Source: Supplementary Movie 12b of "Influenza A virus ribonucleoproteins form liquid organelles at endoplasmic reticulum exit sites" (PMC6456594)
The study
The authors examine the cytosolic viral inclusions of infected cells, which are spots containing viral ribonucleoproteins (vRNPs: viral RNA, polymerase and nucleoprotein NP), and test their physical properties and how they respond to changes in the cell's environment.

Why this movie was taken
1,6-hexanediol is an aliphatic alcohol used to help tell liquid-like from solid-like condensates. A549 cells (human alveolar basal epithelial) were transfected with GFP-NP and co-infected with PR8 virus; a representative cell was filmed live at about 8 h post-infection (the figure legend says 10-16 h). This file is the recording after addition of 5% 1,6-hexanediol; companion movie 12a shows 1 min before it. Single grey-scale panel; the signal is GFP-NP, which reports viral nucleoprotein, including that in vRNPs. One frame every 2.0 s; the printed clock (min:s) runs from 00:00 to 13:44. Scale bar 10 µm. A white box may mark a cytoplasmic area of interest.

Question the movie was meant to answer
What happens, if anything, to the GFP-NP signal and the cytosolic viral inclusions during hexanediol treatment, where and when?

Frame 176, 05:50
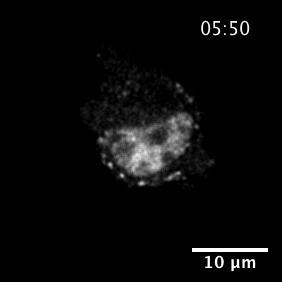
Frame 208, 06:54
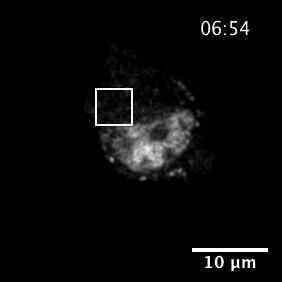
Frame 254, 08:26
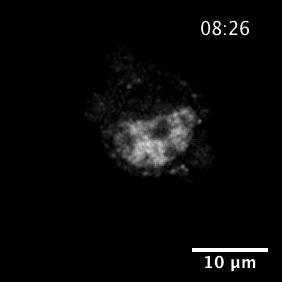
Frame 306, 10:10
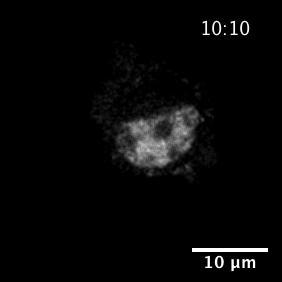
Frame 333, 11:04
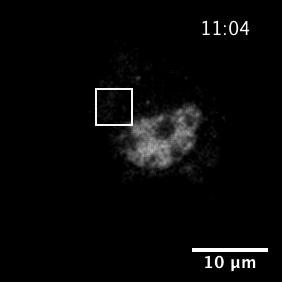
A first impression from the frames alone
Delayed, staggered loss of viral inclusions after minutes of persistence in hexanediol, while nuclear NP stays largely in place. Seen: most inclusions are still compact at 05:50. Rim inclusions then thin from about 06:00, the bead cluster and nuclear-tip spot fade between about 09:18 and 11:04, and the textured nucleus with its void remains. Known: liquid condensates sensitive to hexanediol often dissolve within seconds to a couple of minutes, and long exposure to 5% harms cells. Inference: the lag and the staggered order suggest slow loosening, tethering to membranes, or a secondary effect (energy loss, membrane damage) rather than direct melting. The nuclear NP pool would then be held by something less sensitive, such as RNA or chromatin. Focus drift is not excluded.

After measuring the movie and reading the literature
Flu virus spots fade late under hexanediol
In one flu-infected cell treated with 5% hexanediol, the viral spots stay for about six minutes and then fade at different times over the next six, as the source paper already reports; a second treated cell lost half its spot signal in about two minutes, so the long delay is not general.

The claim needs z-stacks, a matched medium control and damage reporters to settle its cause; none is available here, so what follows is a description of one cell plus one comparison cell.

Influenza inclusions are vRNP-rich spots in the cytosol. The first reader saw them persist for minutes in 5% hexanediol, then vanish at different times, while nuclear NP stays. The pixels agree. Some 44-47 spots are detected for six minutes, then fewer, down to 17 near 11:00. All 22 spots followed from frame 160 reach half brightness, between 340 and 692 s, with the rim, lower-right cluster and nuclear tip in the order the reader gave. The early plateau is a net count; individual spots brighten and dim within it.

Loss occurs in 2 of 2 hexanediol cells and 0 of 3 undrugged movies. The long lag is in 1 of 2: the PA-GFP cell halves its spot signal by 116 s. 'Nuclear NP stays' is true of outline and void to 11:04, but 42% of integrated nuclear signal is gone by then and 90% by the end, through bleaching, a smaller section and a late collapse.

Several measurements go against plain melting. Diffuse cytosolic signal does not rise as spots go, spots become about 10% broader, the nuclear section shrinks by a fifth, and the cell blebs from the first frames. Focus or shape change and cell damage are therefore real contributors whose share I cannot separate. Fade time does not follow brightness; spots on the right fade later (p=0.006, uncorrected), and neighbours are not significantly alike. These do not decide between inclusion age, tethering and regional effects.

Movement also drops: jumps over 3 px fall from 6-9% in the first two minutes (7% before drug) to 0-1% in six of eight later windows. The PA-GFP cell does not repeat this: it keeps 15-18% while losing its spots. It is a lead from one cell, not a rule.

The paper already reports the finding: 5-10 min needed, inclusions not dissolving together, some resisting, blebbing in GFP-NP cells, with liquid-to-solid transition proposed. Fig. 3a shows this same cell at four times with the nucleus retained. The nearest other work opened, PMC10154025, scores fixed cells at 30 min; rotavirus viroplasms show similar graded sensitivity; chromatin freezing and toxicity at 5% are known.

Verdict: real, expected for this drug, and in the source paper. The reader's mechanisms remain untested.

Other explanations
1. Focus or cell-shape change alone (about 20%). For: nuclear section -20%, spots about 10% broader, no diffuse gain, left side lost first. Against: no new spots enter and the nuclear void stays sharp; undrugged cells keep spots. The 15b cell also changes shape as its spots go, so it does not exclude this.
2. Loss wholly secondary to damage or energy failure (about 20%). For: blebs in the first frames, less movement after about 2 min, whole-cell signal collapse after about 10:30; 5% lowers viability in other cells. Against: 15b loses spots while they still move and its cytosol stays filled. Untested.
3. Stagger from inclusion-intrinsic liquid-to-solid change (authors' view): open. For: some resist; FRAP varies. No link of fade time to brightness and a left-right trend neither prove nor exclude it.
4. Bleaching alone: rejected; nuclear mean falls about 15% by frame 211 and medium-only spots persist.
5. Membrane tethering, and nuclear NP held by RNA or chromatin: both untested. Chromatin is frozen by 5% hexanediol, but nuclear NP falls here too.

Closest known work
PMC6456594 (source; opened): same cell, same lag, stagger, blebbing; left over are only the per-spot times and the reduced movement.
PMC10154025 (opened, hexanediol passages): same lab; 5% hexanediol for 30 min dissolves native inclusions, nucleozin-hardened ones resist; fixed cells, no time course.
PMC8561643 (opened, hexanediol passages): rotavirus viroplasms dissolve in about 30 s early in infection, large late ones resist; graded sensitivity, other virus.
PMC7898662 (opened, passages): 5% hexanediol freezes and condenses chromatin; arrest of chromatin, not cytosolic inclusions.
PMC8369800 (opened, passages): 5-10% hexanediol sharply lowers viability of mouse stem cells.
PMC7948595 (search abstract only): impairs kinases and phosphatases.
PMC10695400, PMC10607852 (opened): no match for hexanediol.

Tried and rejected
Bleaching alone; splices or repeats. Clustered fade times among neighbours: p=0.16, not supported. A general movement arrest: not supported by the 15b tracks. The frame-correlation measure suggested slowing in 15b (0.39 to about 0.84 at 40 s) but also rose in medium-only 13b (0.35 to about 0.6), and once spots are gone it reflects static background, so it is not used. Nuclear texture gave no hexanediol-specific change. Nuclear edge by angle was too noisy. Spot counts after about frame 340 are unreliable: fragments of the dim nucleus are counted, and the rise after 12:40 is an artefact. First registration script failed on a library argument.

